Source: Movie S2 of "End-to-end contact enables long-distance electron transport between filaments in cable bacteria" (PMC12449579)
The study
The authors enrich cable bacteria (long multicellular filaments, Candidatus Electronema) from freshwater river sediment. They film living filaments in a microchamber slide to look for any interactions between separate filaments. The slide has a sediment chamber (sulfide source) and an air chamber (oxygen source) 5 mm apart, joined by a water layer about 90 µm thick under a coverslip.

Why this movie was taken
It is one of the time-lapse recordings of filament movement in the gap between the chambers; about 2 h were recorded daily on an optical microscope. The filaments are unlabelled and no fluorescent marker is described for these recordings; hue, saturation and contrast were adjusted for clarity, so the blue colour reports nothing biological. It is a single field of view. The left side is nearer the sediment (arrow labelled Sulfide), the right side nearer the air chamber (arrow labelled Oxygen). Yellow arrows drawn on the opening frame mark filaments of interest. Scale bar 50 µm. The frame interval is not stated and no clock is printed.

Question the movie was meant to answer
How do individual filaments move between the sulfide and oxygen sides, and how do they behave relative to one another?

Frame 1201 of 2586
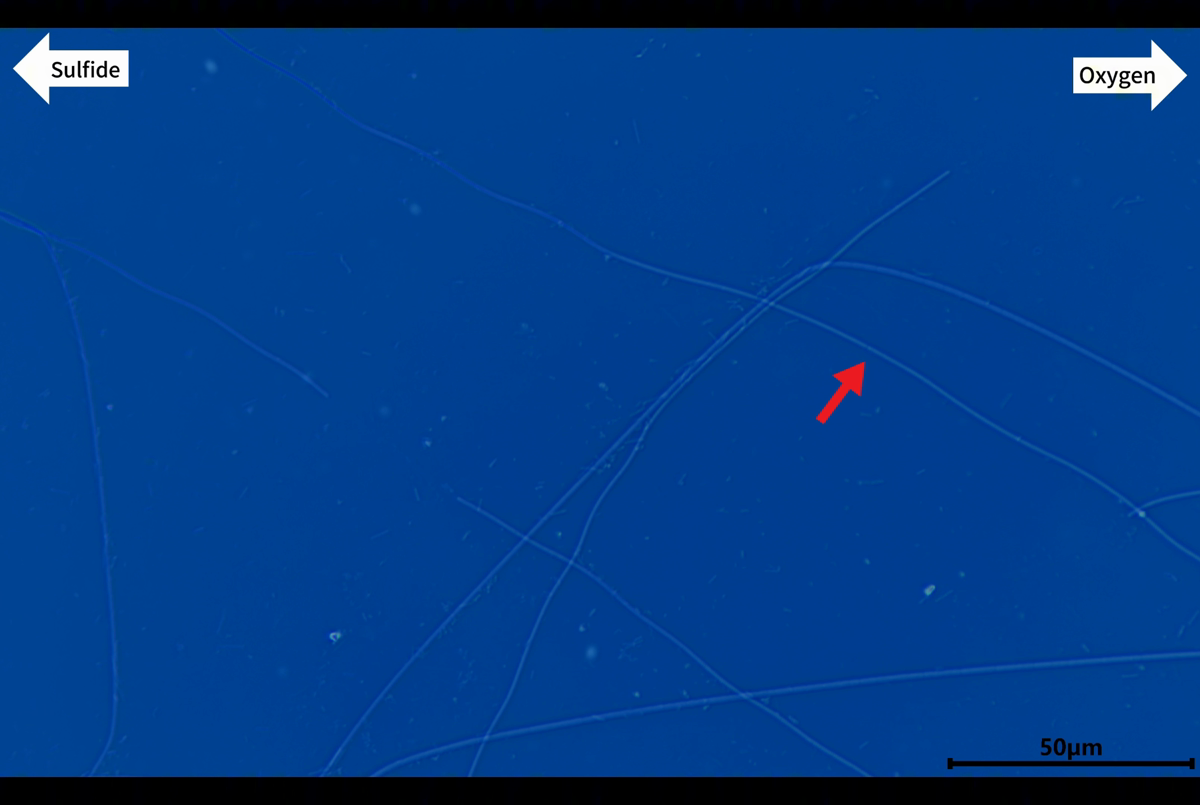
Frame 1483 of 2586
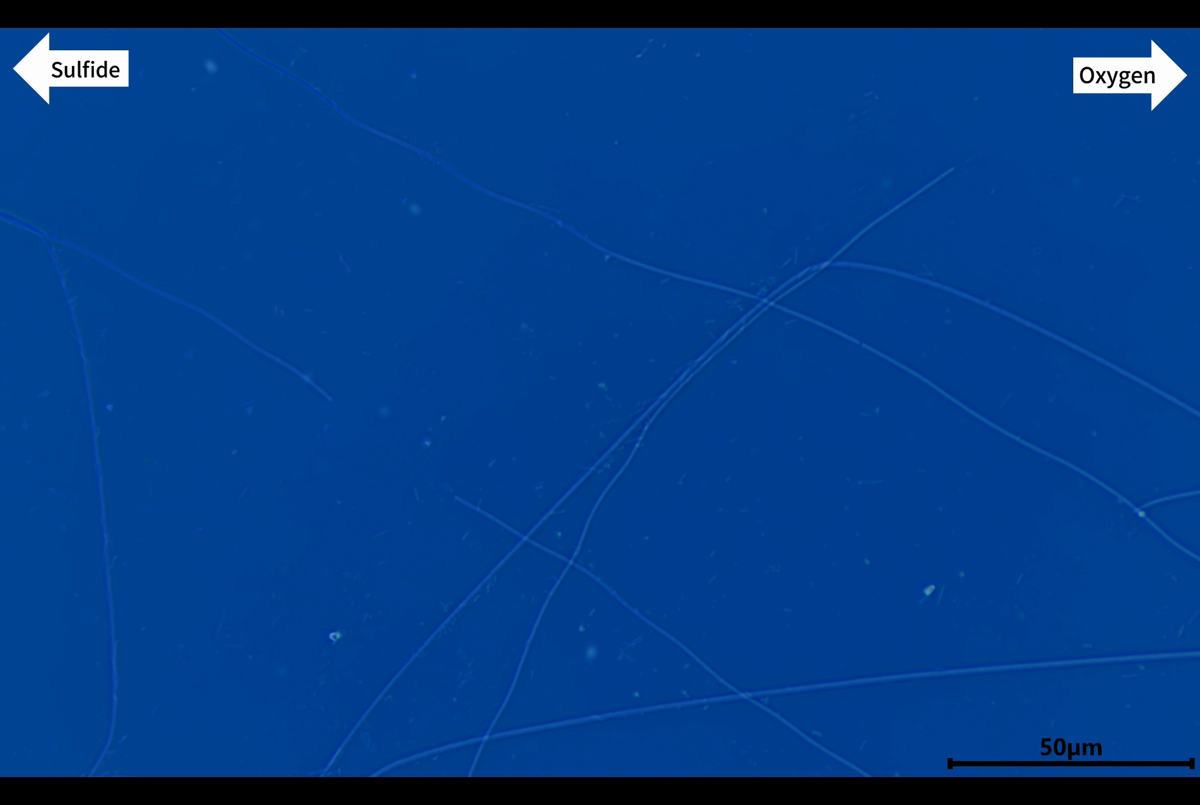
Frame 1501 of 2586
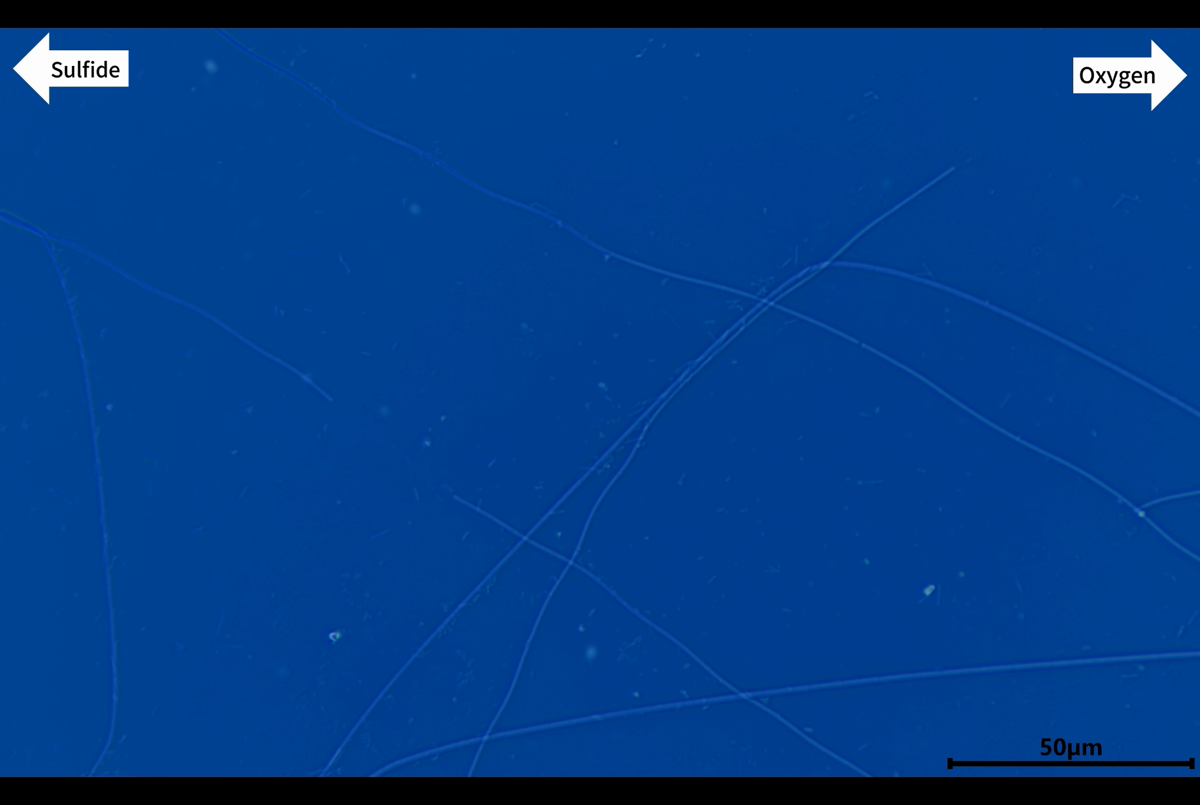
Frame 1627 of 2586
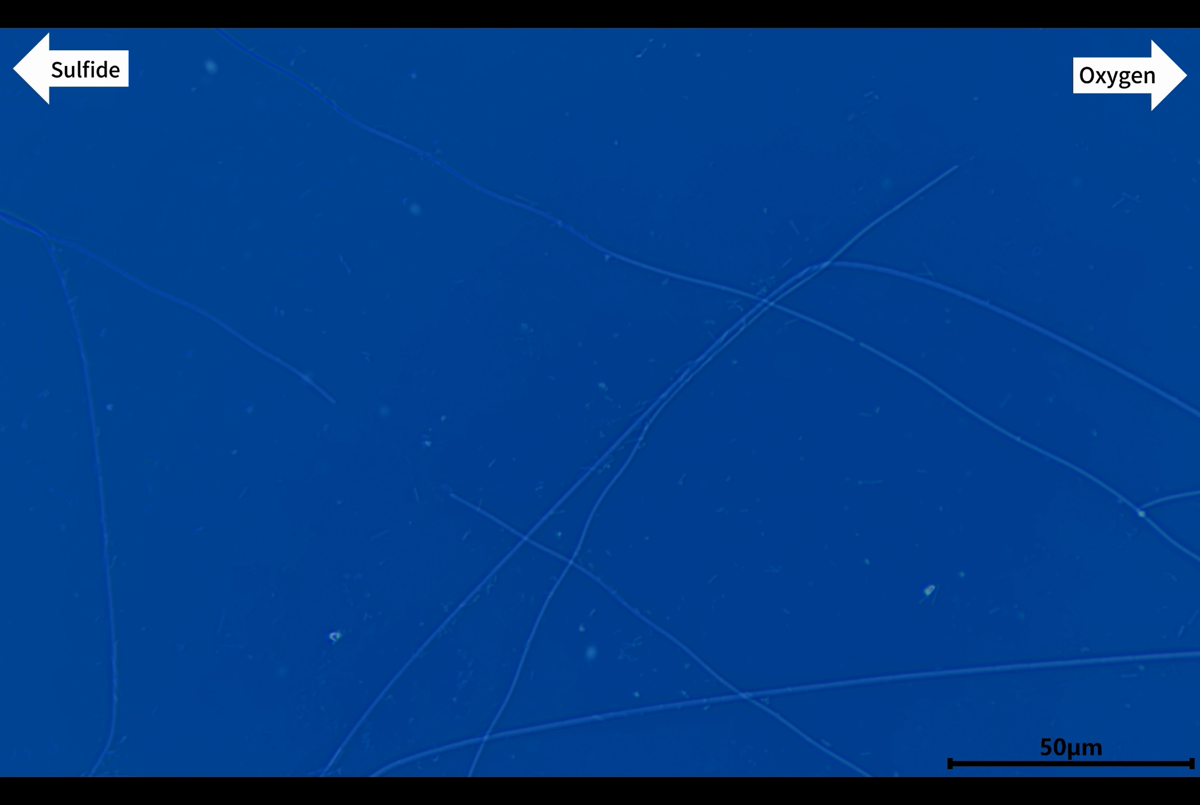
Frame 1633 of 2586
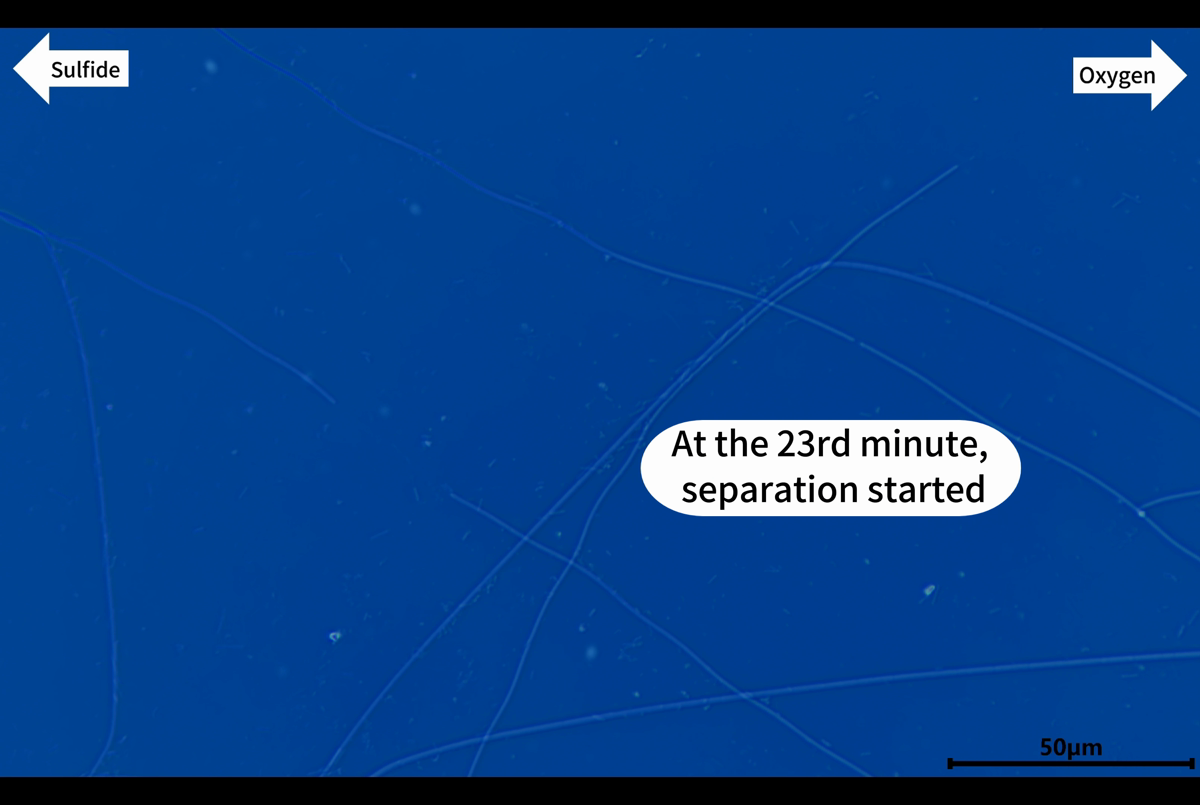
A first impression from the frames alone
Reversal is a slow wind-down over minutes, and this wind-down opens the gap between the pair. Seen in frames: the oxygen-side tip moves toward sulfide at about 0.005 µm per frame (1.3 µm over frames 1201-1483), then about 0.003 (0.4 µm over 1501-1627), then almost nothing (about 0.1 µm), and turns back near frame 1800. The sulfide-side tip keeps a nearly steady 0.006-0.007 µm per frame throughout. The gap therefore opens mainly because the follower slows, not because the leader speeds up. The paired filaments' tip also idles (about frames 2065-2286) before backing away, and the mid-field end pauses before turning. Established knowledge: cable bacteria have been reported to change direction abruptly. Inference: cells along a filament may switch gliding direction one after another, so opposed cells compete for several minutes before one direction wins. Increasing drag or fading metabolic drive would also cause slowing, but would not by itself cause reversal.

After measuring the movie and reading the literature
Gliding filaments often brake slowly, restart quickly
In one movie, four of four measurable cable bacteria tips slowed or paused for minutes before turning and then set off backwards quickly, but in a second movie only one of three turns showed the slow braking.

The test that would decide the mechanism could not be made. If cells along a filament push against each other, the body should stretch or shorten during braking. I tried to follow body texture, but the compressed file freezes it between refreshes and the method failed even during steady gliding. Bowing was not found either. The cause is untested.

What is seen is movement. I tracked tips along their paths and, because the file holds motion and then jumps, judged S2 speeds only on refresh frames 150 apart. Braking or pausing precedes 4 of 4 scorable reversals. The oxygen-side tip goes -5.9, -2.3, -1.0, then +7.3 nm per frame. The paired tip goes +3.9, +0.9, then -8.1; the mid-field end +4.7, +1.7, then -7.2; a left-edge end -2.3, -0.1, then +5.3. Only the oxygen-side tip shows a clear decline over two intervals. Each turns at its own time while others glide on, and debris barely moves, so drift and uneven sampling are excluded.

The first reader missed the asymmetry: the brake is slow, but the restart takes less than one interval. A general overshoot is not shown.

Several measurements count against a simple reading. In S3 only 1 of 3 turns at normal playback shows braking; two turn sharply. S3 frames 600-1020 were excluded because all ends change speed together, a playback change; the sharp turns there give no support. S4 had no scorable turn. In S2 the oxygen-side tip slowed in head-on contact and recovered without reversing, and the mid end paused and resumed. Slowing alone therefore does not predict a turn.

The gap claim is partly right. As the gap opened, the leader went from -5.5 to -8.8 and the follower from -3.1 to -5.9, so the leader outran a follower that was itself speeding up. Follower braking widened the gap only later. This is one pair and one separation.

Opposed cells remain the favoured idea, at about 40%; load, or a general fall in drive followed by a synchronous flip, are close rivals.

The source paper describes contact, separation and back-and-forth paths, but no speed trace or braking was found in the parts read; supplements were unavailable. The nearest paper opened, on filamentous cyanobacteria, already reports slowing around reversals. What is left as new is minutes-long braking and quick restart in a few cable bacteria tips, with the earlier cable-bacteria motility work unread.

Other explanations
(a) External load or path conditions (about 30%). For: the oxygen-side tip slowed in head-on contact and recovered without reversing. Against: fork, mid and left ends brake without a visible obstacle; drag alone does not reverse direction.
(b) Falling drive in all cells, then a synchronous flip (about 25%). For: quick restart in 7 of 7. Against: nothing decisive; needs strain or redox data.
(c) Codec or playback artefact (about 5% for S2 braking; likely for single-frame snaps such as the fork's 0.45 um jump at 2301-2306). Against: braking and reversal survive on refresh frames alone.
(d) Stage drift: rejected.

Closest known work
PMC12286601 (opened by passages), Rosko et al. 2025, filamentous cyanobacteria: reversals come with deceleration-acceleration and long-tailed stoppage times, and a bead-spring model with mechanosensing cells. Same: slowing around reversal in a multicellular glider, and the cell-coordination idea. Different: cyanobacteria at around 0.5-1 um/s with most reversals taking seconds. Left as new: measured braking over minutes and quick restart in a few cable bacteria tips. PMC12956854, PMC11178357 and PMC10803039 (not opened; abstracts) concern cyanobacterial direction switching, gliding forces and Myxococcus mechanosensitive reversal. The cable-bacteria motility work cited as ref. 6 was not found in searches and was not read; it may already contain this.

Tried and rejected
First ridge trace was poor and was replaced. Running-window overshoots of 10-13 nm/frame were discounted after finding codec steps. Body-texture tracking for strain failed during steady gliding. Lateral bowing: none. S3's frames 600-1020 rejected as a playback change. S4 kymographs gave no scorable turn.

